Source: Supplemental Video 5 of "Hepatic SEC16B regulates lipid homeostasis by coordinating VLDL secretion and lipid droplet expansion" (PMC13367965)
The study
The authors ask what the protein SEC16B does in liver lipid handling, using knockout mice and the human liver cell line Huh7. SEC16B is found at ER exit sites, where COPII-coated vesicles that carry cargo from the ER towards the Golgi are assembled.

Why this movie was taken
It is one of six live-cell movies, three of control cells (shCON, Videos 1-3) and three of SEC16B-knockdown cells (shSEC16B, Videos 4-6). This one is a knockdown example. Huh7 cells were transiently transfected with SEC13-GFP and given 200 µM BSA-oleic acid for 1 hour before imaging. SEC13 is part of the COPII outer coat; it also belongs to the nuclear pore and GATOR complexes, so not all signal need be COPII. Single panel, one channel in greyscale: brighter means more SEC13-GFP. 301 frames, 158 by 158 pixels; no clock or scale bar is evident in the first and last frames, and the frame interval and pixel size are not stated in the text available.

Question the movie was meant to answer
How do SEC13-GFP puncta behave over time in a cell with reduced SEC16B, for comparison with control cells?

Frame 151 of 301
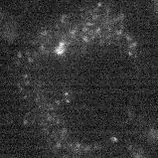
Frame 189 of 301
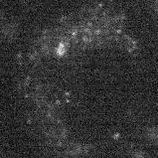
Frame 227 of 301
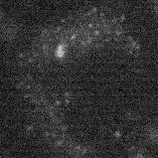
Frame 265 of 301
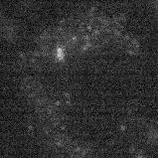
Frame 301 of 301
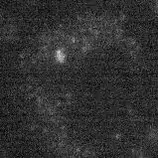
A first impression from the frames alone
The late creep may be one-directional movement of most of the cytoplasm, not inward movement toward the dark region. The notes describe the upper arc creeping toward the dark region after about frame 189. Over the same stretch, the contact sheets suggest that a site at the lower end of the arc, on the opposite side of the dark region, moves AWAY from that region in the same image direction. A dim site on the outer lower-left flank and the outermost upper site also shift this way, while the close pair and the out-of-focus edge blobs stay almost still. Stage drift should move all of these, so it is a poor explanation. If the movement is real, the cell body or its ER slides past an anchored structure late in the movie, through cell migration, a cortical contraction or flow. The 'toward the nucleus' reading would then be wrong. Uncertainty comes from how faint the lower sites are by then, so a site's identity could be mistaken.

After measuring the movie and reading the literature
Late cell deformation, not one-way cytoplasm sliding
In one knockdown liver cell, late in the movie, the upper-left part of the cell shifts inwards by about six pixels and carries its ER exit sites along, while most other parts move a pixel or less and a few sites move the opposite way, so it looks like an ordinary local change of cell shape and not a slide of the whole cytoplasm.

This report concerns one cell and one event. No membrane, nuclear or actin channel exists, so the cause cannot be tested here. What can be tested is where the sites move.

The first reader proposed that most of the cytoplasm slides one way late in the movie. The named movements are real. Between frames 151-190 and 271-301 the upper-left arc and patch move down about 6 px, the lower-left site 7 px and the lower end about 3 px, while the close pair moves 1.6 px and the one field-edge blob that passes the injected-shift control 0.3 px. Spot widths and continuous tracks argue against focus change and mistaken identity. Two other edge blobs failed the control and do not count.

The summary is too broad. By plain count 46 of 84 map boxes move down more than 1 px, which favours the first reader. But 33 of those 46 lie in the upper-left arc. Elsewhere only 13 of 46 do, and 6 of 14 lower-arc boxes move up. A localized hump fits best, 84% against 44% for a uniform slide. That figure flatters it, since the boxes overlap and the shape was chosen afterwards. Predicting held-out areas it reaches 40%, a radial collapse 20% and a uniform slide 10%. So localized motion is the best of the models tried, but it leaves much unexplained, including the lower-left site and the lower end.

The signal edge at upper left moves inward 6.0 px in one stretch but only 1.8 px in another. The dark region's upper-left edge moves 4.6 px, its upper-right edge not at all. Its lower edge moves 0.6-2.1 px, less than the lower-end site beside it, so that site does move away from the dark region, as first reported.

I favour local deformation or retraction of the upper-left cell body (about 65%), with whole-cell migration at 15% and a one-way slide at 10%. For the upper-left arc 'toward the dark region' stays a fair description; as a statement about the whole cell neither it nor 'one direction' holds.

None of 5 other movies shows the broad shift. Video 6 has a tail moving 6.6 px inward, at modest correlation. No link to SEC16B can be drawn.

The source paper reports track speeds and displacements only and mentions no motion correction. The nearest opened work, PMC9005622, already shows uneven cell deformation at up to about 1 µm/min. What remains new is only the label and cell type. The finding is ordinary, a caution for puncta tracking.

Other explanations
1. Slide of most cytoplasm past an anchored structure (first reader): about 10%. For: 46 of 84 boxes >1 px down; upper arc, lower-left site and lower end agree in direction; lower end leaves the adjacent dark edge. Against: only 13 of 46 boxes outside the upper-left arc; 6 of 14 lower-arc boxes go up; held-out R2 0.10.
2. Whole-cell migration with rear retraction at upper left: about 15%, overlaps the best explanation. For: lower dark edge at x85-100 and lower end move the same way. Against: flank and pair about 1 px; dark-region bottom at x70-85 0.6 px; leading edge outside the field, so untested.
3. Radial collapse to the dark region: about 5%. For: mean inward component positive in all four regions, held-out R2 0.20. Against: lower end and lower-left site go outward.
4. Independent ER remodelling at the lower sites together with local movement above: likely contributor for the lower-left site, untested.
5. Stage drift or whole-cell rotation: under 3%. One valid blob still within about 1 px; rigid fit 0.45 against 0.44 for uniform.
6. Focus change or wrong identity: under 5%.
7. SEC16B effect: not testable; 1 of 3 knockdown movies has the broad shift, 0 of 3 controls.

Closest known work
PMC9005622 (opened), nearest: velocimetry of whole-cell mass in RPE and other cells shows unequal regional displacement, more deformation in cytoplasm than nucleus, maximum velocities to about 1 µm/min. Same: regional non-rigid deformation and similar rate (here about 6 px in 110 s, about 0.85 µm/min if 0.258 µm per pixel). Left as new: only that it is seen with SEC13-GFP in one Huh7 cell.
PMC5155589 (opened): cell locomotion adds to intracellular particle motion, in Acanthamoeba.
PMC535927 (opened): particle tracking corrected for global movement and local deformation of cells.
PMC9120458 (opened): ER gathers near the nucleus during rearward nuclear movement in fibroblasts over 2 h; slower, other stimulus.
PMC6863396, PMC7463699: search results only, not opened.

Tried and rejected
Uniform, rigid, radial and affine motion; drift; focus and identity. My own earlier statement that the lower end merely follows the dark region's edge was dropped: the adjacent edge moves 0.6 px and the site 3-5. The in-sample 84% for the hump was demoted to 40% on held-out areas. Polar tracing of the dark region failed on the right side. Single-spot tracking kept 51 of 78 seeds and has mis-tracks near the top.

